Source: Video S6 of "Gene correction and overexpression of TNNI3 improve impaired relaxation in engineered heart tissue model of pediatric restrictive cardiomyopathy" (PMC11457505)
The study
The authors made human iPSCs from a child with restrictive cardiomyopathy carrying a heterozygous TNNI3 R170W mutation (cardiac troponin I), and an isogenic line with the mutation corrected by CRISPR/Cas9. Heart muscle cells from each were cast in a fibrin/Matrigel gel between flexible PDMS pillars to form engineered heart tissues (EHTs), and their mechanics were compared.

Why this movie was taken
It is the representative recording of an EHT from the isogenic (corrected) line, electrically stimulated at 1 Hz, about 2 weeks after casting. It is a single-panel greyscale video-microscopy view with no fluorescent marker described. Pillars are 12 mm long, 1.2 mm in diameter and 6.5 mm apart. The methods give 3.79 µm per pixel for captured images; whether this holds for the posted file is unsure. No clock or scale bar is visible in the frames shown, and the frame rate is not stated. No label in the frames confirms the cell line.

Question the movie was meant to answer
How does the tissue move over each paced cycle, in timing and in extent, so that pillar deflection and force can be measured?

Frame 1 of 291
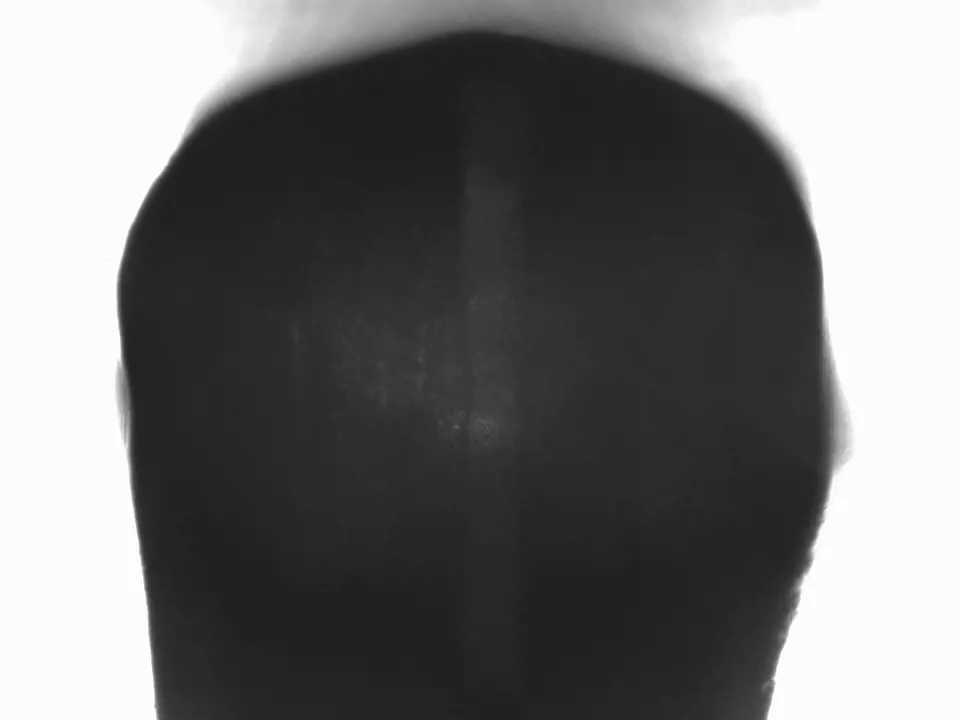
This engineered heart tissue is a strip of human iPSC-derived heart muscle cells, cast in fibrin/Matrigel and anchored to flexible pillars that act as springs it must bend with each beat. In cardiomyocytes generally, a pacing pulse triggers an action potential, and calcium entry releases more calcium from the sarcoplasmic reticulum. Calcium binds troponin C, troponin I loosens its hold on actin, and myosin pulls. As calcium is pumped away, troponin I restores inhibition and the stretched pillars help re-lengthen the muscle. Here the R170W change in troponin I should be corrected, though the frame itself cannot confirm the line. Pacing at 1 Hz will test how far this tissue shortens and, importantly for a disease of poor relaxation, how promptly it returns.

The cells and matrix have already compacted into one dense, cohesive body: it blocks nearly all transmitted light and has a smooth, continuous margin. Its broad, rounded end narrowing toward the body of the strip is probably where tissue wraps a pillar, with the pale haze beyond perhaps an out-of-focus pillar or loose gel. Individual cells and sarcomeres are hidden. A single frame cannot show whether the muscle is resting or contracting, so this outline serves only as a reference position.

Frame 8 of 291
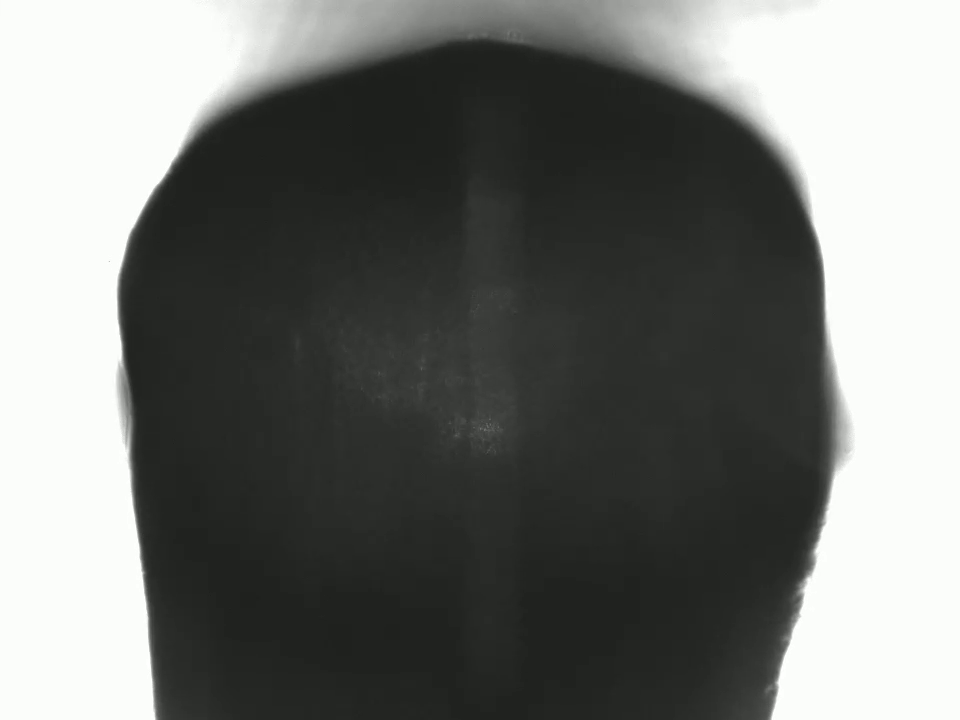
The muscle is shortening and pulling its anchored end inward, probably bending the hidden pillar, as expected when calcium has reached troponin C and myosin is pulling on actin. The rounded cap moves toward the body of the strip, mostly over the first few frames, is farthest in at about frame 6, and by frame 8 has slipped back only a trace. Tension and the pillar's recoil are therefore close to balanced.

The cap and its shoulders move inward more than the side margins lower down. Those lower margins instead spread apart by nearly one percent of the strip's width, while the broad end keeps almost the same width. That pattern fits pull along the strip's long axis, with some thickening of the muscle, better than drift of the whole preparation, which would carry every margin equally. The smooth, joint movement of the cap is consistent with well-coupled cells contracting together, though electrical spread is not visible.

Frame 1 therefore shows a longer state than now, though perhaps already early in the twitch rather than at full rest. The return has barely begun, so relaxation is still untested.

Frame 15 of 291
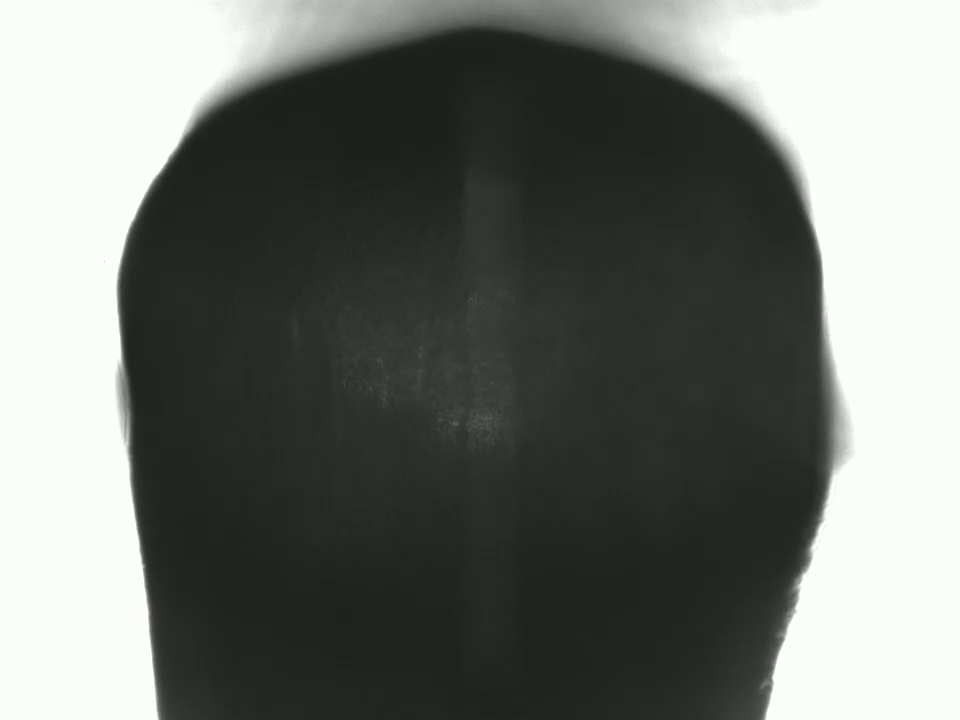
The muscle is now relaxing: its anchored end moves back outward as the bent pillar recoils and re-lengthens the strip. Most of the cap's return comes early in the interval. It then slows, leaving about a tenth of the stroke still to go at frame 15, so tension probably falls quickly before the tissue nears its resting length. Frame 8 therefore lay close to peak shortening.

Underneath, calcium is presumably being pumped back into the sarcoplasmic reticulum and out of the cells. As it leaves troponin C, troponin I again blocks actin, and cross-bridges detach without being replaced. This is the step the R170W variant could disturb, but one return without a known frame rate cannot show that correction restored its speed.

The speckled tissue within the broad end travels outward nearly as far as the cap, so this end moves almost as one block, as expected if it is gripped around the pillar. The lower flanks move much less along the strip and draw in, so most of the length change probably lies in the muscle between the pillars rather than around this one. The slow end could be true rest or a lingering tail of tension; the next beat should help decide.

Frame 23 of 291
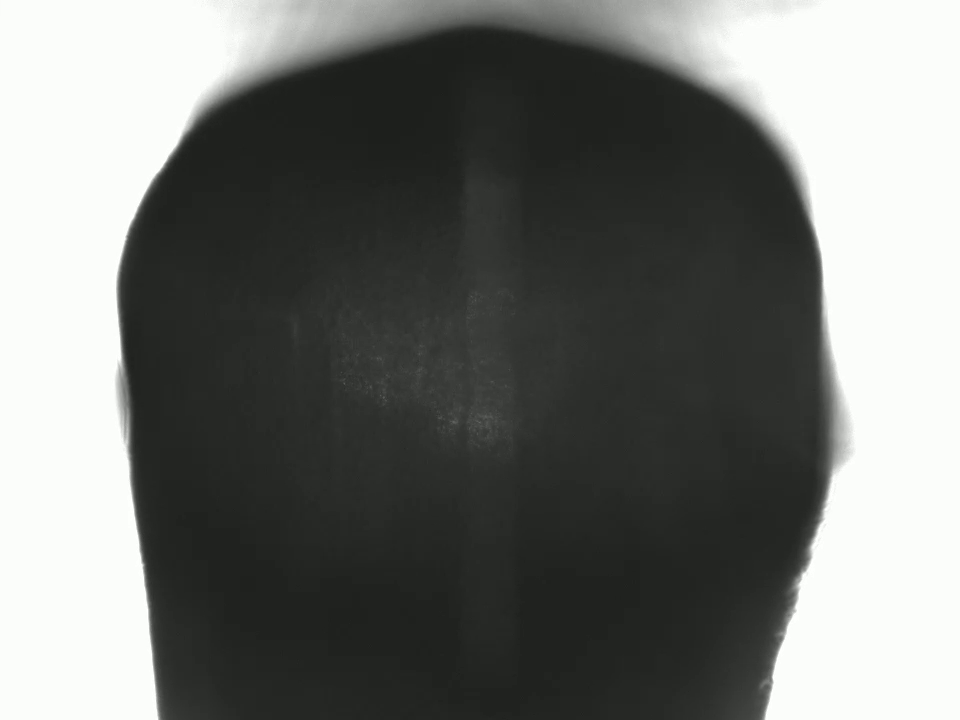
The muscle is settling into rest between beats: no new contraction starts, but the cap and the speckled tissue beneath it creep outward together by about a tenth of the twitch's stroke, mostly before frame 18. The movement has almost stopped by frame 23. Frame 15 was therefore near, but not at, the end of re-lengthening, and the twitch ends in a short slow tail rather than an abrupt stop.

This is the tissue's equivalent of diastole. Calcium is probably low enough for troponin I to hold actin largely blocked, while the cells presumably stay polarised until the next pacing pulse. The creep could be the last cross-bridges letting go, or viscoelastic recovery of cells, matrix and pillar; position alone cannot separate them. A still outline does not mean zero force either: in engineered heart tissues generally, compacted matrix and passive cell stiffness keep some pull on the pillars, and a steady residue of active cross-bridges would look the same.

Nearing a standstill before the next beat suggests that this twitch relaxes to a stable length within its cycle, a useful sign given the disease. Without a known frame rate or the mutant for comparison, it does not show normal relaxation speed.

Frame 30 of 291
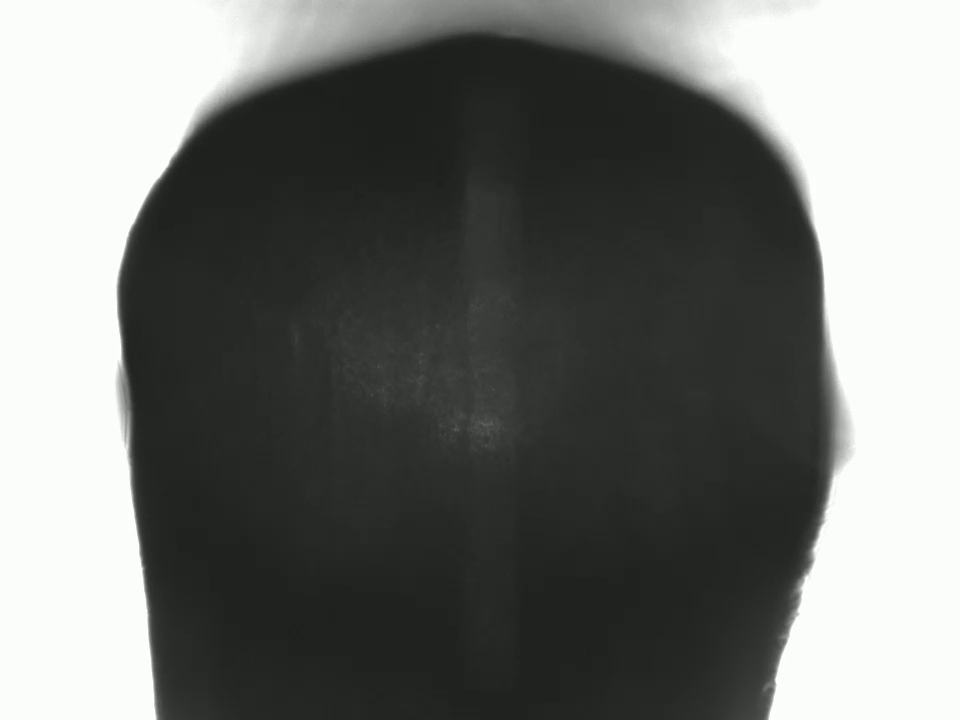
The muscle has begun its next twitch: after holding close to its resting length through most of this interval, the cap turns inward at about frame 28 and moves fastest into frame 30. A pacing pulse has presumably just triggered an action potential, and calcium is again relieving troponin I's block on actin. Cross-bridges are now probably being recruited faster than they detach, so tension is rising and bending the pillar.

The speckled tissue beneath the cap moves inward by almost the same amount, so the end wrapped around the pillar is carried as a block. The lower flanks follow only about a third as far along the strip and spread apart by nearly one percent of its width. Surface detail on one flank moves outward about as far as it moves along the strip, more than a tapered body sliding along its axis would give, so shortening muscle is probably thickening there.

The preceding near-stillness shows that re-lengthening had levelled off before this beat began, so any remaining tail of tension was too small to see as movement. If each 1 Hz pulse produces one beat, a cycle may span roughly 30 frames, but a second onset or peak is needed to confirm that. Peak shortening is not yet evident.

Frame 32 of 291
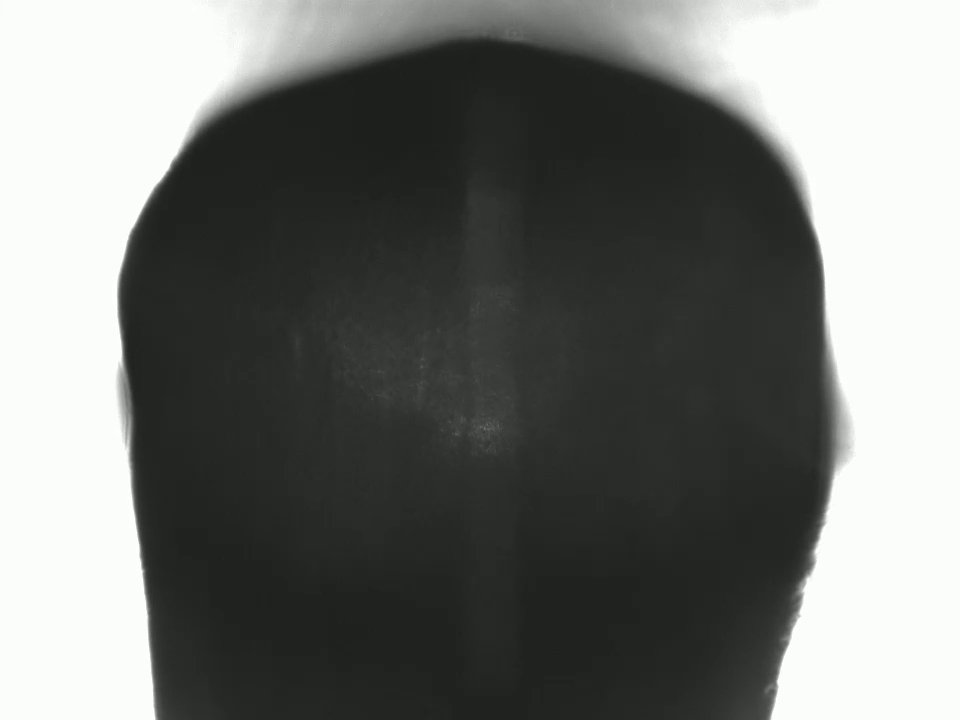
The muscle is in the rising phase of its second twitch. Over just two frames the cap moves clearly inward along the strip, by nearly a third of a full stroke, carrying its shoulders with it, so the cells are still winning against the pillar's spring. Calcium is probably near its highest level, with much of the thin filament released from troponin I's block. Force in heart muscle generally lags the calcium rise because cross-bridges take time to attach and cycle.

The speckled tissue beneath the cap follows in the same direction and almost as far, so little shortening is happening within the broad end itself. The lower flanks, nearer the strip's body, lag well behind along the axis, so the tissue between them and the pillar end is shortening. They also spread further than at frame 30, which strengthens the case for thickening.

The smooth cap shows no local lag or dimple, which fits well-coupled cells, although an end held around a pillar would stay smooth in any case. No slowing or reversal can be judged from this brief step, so peak shortening and cycle length remain open.

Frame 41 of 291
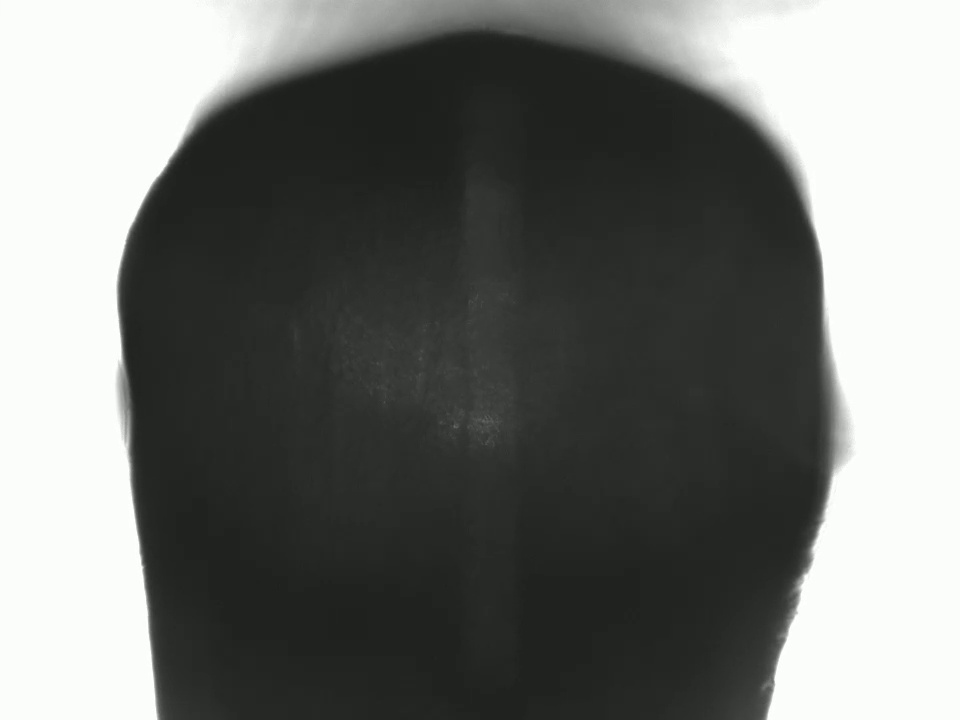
The muscle has passed its second peak and is relaxing. After frame 32 the cap gains about a fifth of the stroke more, holds almost still from about frame 34 to 36, then turns outward at about frame 37 and is roughly two-thirds of the way back by frame 41. Frame 32 was therefore still on the rise. During the brief plateau, active tension and pillar recoil were nearly balanced. Then probably enough calcium had left troponin C for troponin I to re-block actin, so cross-bridges were lost faster than replaced and the pillar began re-lengthening the strip.

The speckled tissue beneath the cap returns outward nearly as far, still moving with the pillar end. The lower flanks draw in by about one percent of the strip's width, reversing the spread seen on contraction, as muscle thinning while it lengthens would do.

Two peaks roughly 28 to 30 frames apart support the estimated cycle. If pacing is captured one-to-one at 1 Hz, shortening takes about a quarter of a second. Relaxation is incomplete, so its duration remains open.

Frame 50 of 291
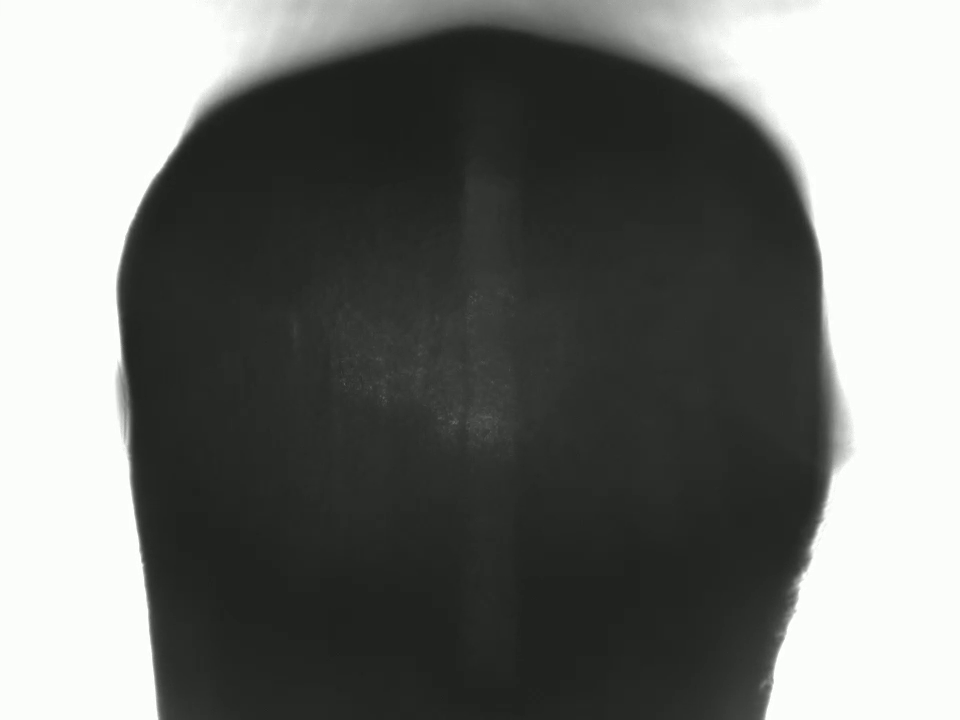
The muscle finishes relaxing and settles back into its resting state, as the pillar's recoil and the tissue's own elasticity outlast the remaining active pull. The cap completes most of its remaining outward travel by about frame 44, then it and the speckled tissue beneath it creep out by roughly another tenth of the stroke through frame 50, with no new contraction. Calcium has presumably fallen far enough for troponin I to hold most of the thin filament blocked, leaving few force-bearing cross-bridges.

The fast part of re-lengthening therefore runs from about frame 37 to 44. If roughly 30 frames make one paced second, that is about a quarter of a second, similar to the inward stroke and leaving a rest before the next pulse. This second return resembles the first, slow tail included, so prompt relaxation appears repeatable in this tissue. That is relevant to a disease of impaired relaxation, but attributing it to the corrected troponin I still requires comparison with the mutant. The movement also cannot reveal steady residual tension.

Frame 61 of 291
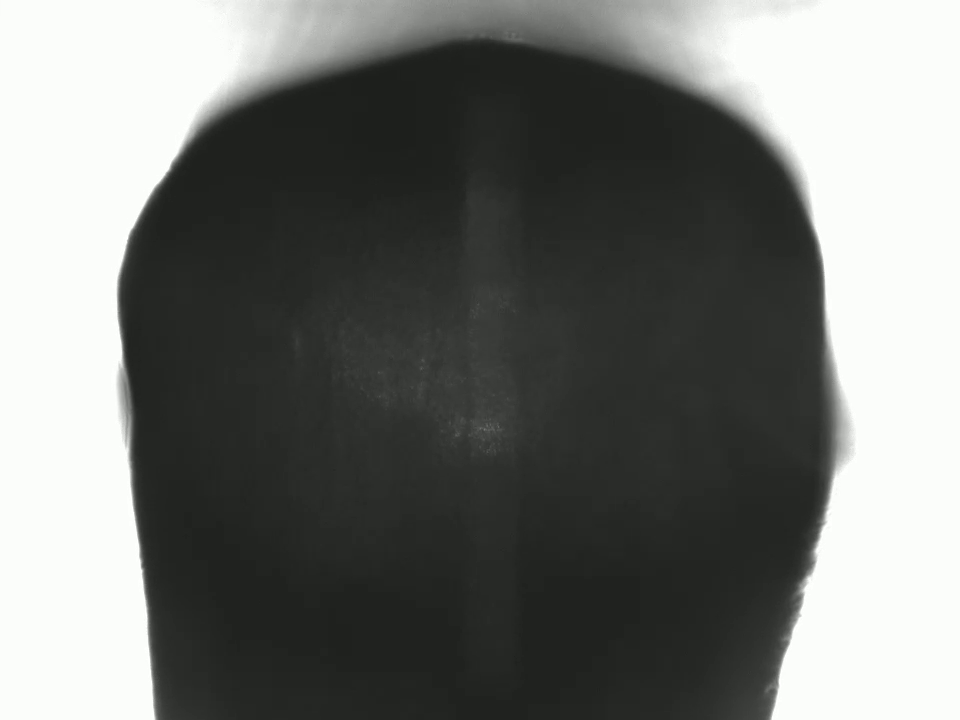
The muscle has started a third twitch and is shortening against the pillar again, presumably after the next pacing pulse has raised calcium and released troponin I's block on actin. The cap holds its resting position through frame 54, has begun to turn inward at frame 55 and is still moving in at frame 61, so peak shortening is not confirmed.

The cap's last slow outward creep ends near its earlier resting position, with no extra beat in the pause. This onset comes about 27 frames after the last one, slightly sooner than the spacing of the first two peaks; uneven frame capture could account for so small a difference. If capture is one-to-one with 1 Hz pacing, about a third of this cycle passes with the cap within a tenth of the stroke from rest.

The speckled tissue beneath the cap follows almost as far, so the end around the pillar again moves as a block. The lower flanks spread by well over one percent of the strip's width, as they did at frame 30. The spread now recurs with shortening, so it belongs to the beat, and it exceeds what sliding of the tapered body would give, which favours thickening.

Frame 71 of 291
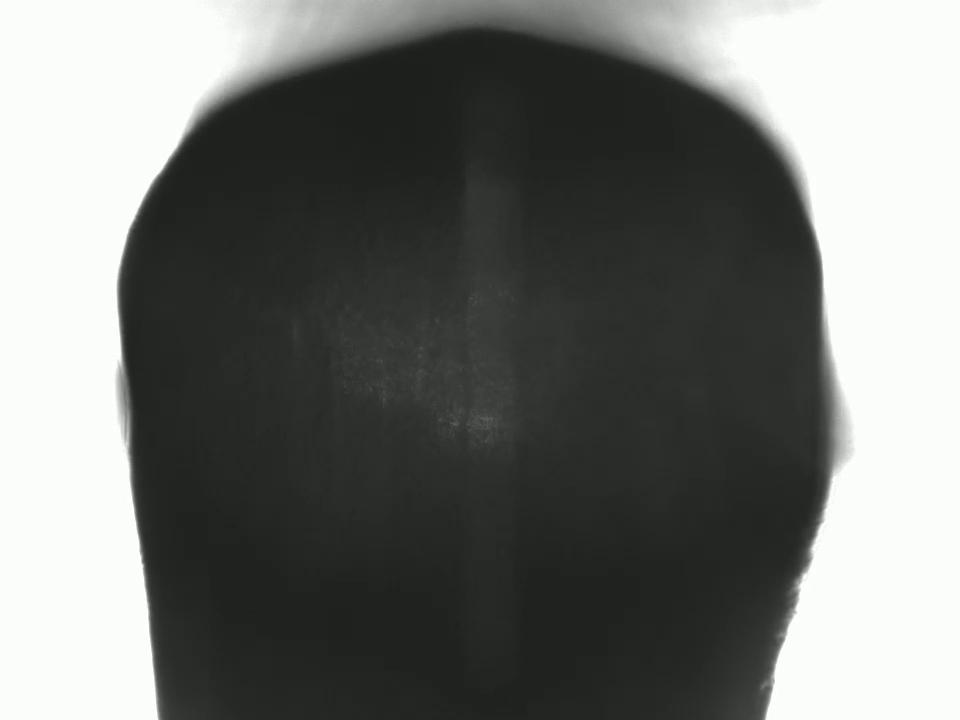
The muscle completes its third peak and relaxes, letting the pillar pull the strip back out. The cap gains a little more to about frame 63, so frame 61 was already close to peak shortening. It has turned outward by frame 64 to 65, makes much of its return by about frame 69, and moves less into frame 71, where a little over a tenth of the stroke remains. Troponin I is presumably re-blocking actin as calcium falls, so cross-bridge loss outpaces recruitment.

This turn comes about 27 frames after the previous one, matching the onset, and the plateau and return look similar. The whole twitch has therefore come slightly early without changing shape. Rest is not yet confirmed.

The speckled tissue beneath the cap moves outward almost equally, so the broad end re-lengthens little within itself. The lower flanks draw in on both sides by more than the gentle taper, especially of the straighter flank, would give by sliding alone. That favours real thinning on relaxation, and thickening on contraction, over simple sliding, though a slight tilt could contribute.

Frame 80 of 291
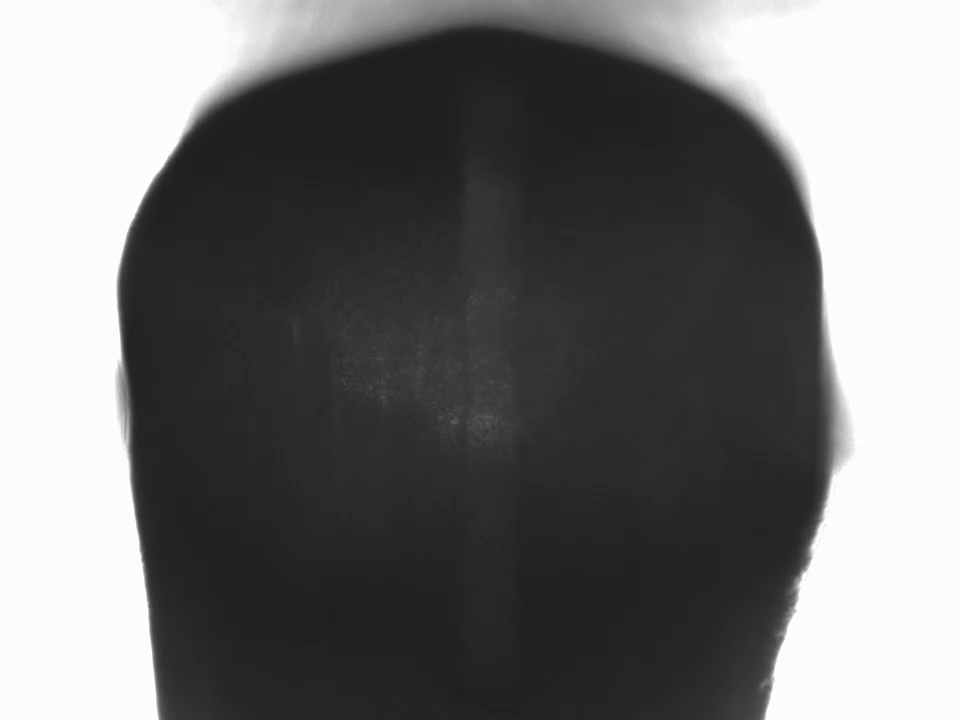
The muscle reaches rest again after its third twitch. The cap and the speckled tissue beneath it creep outward by a little over a tenth of the stroke after frame 71, mostly by frame 75, and then hold their places through frame 80. The fast part of this return took about seven to eight frames from its start near frame 64, much like the one before.

Calcium is presumably back near its diastolic level, with troponin I keeping most cross-bridges from forming, so the pillar's pull is balanced mainly by passive tissue tension. The slow last part of the outward movement could be a few remaining cross-bridges letting go or slow viscoelastic recoil of cells and matrix; the outline cannot tell them apart.

No extra beat interrupts the pause, which fits a tissue following the pacing. At the spacing seen so far, the next contraction should begin near frame 84 to 86.

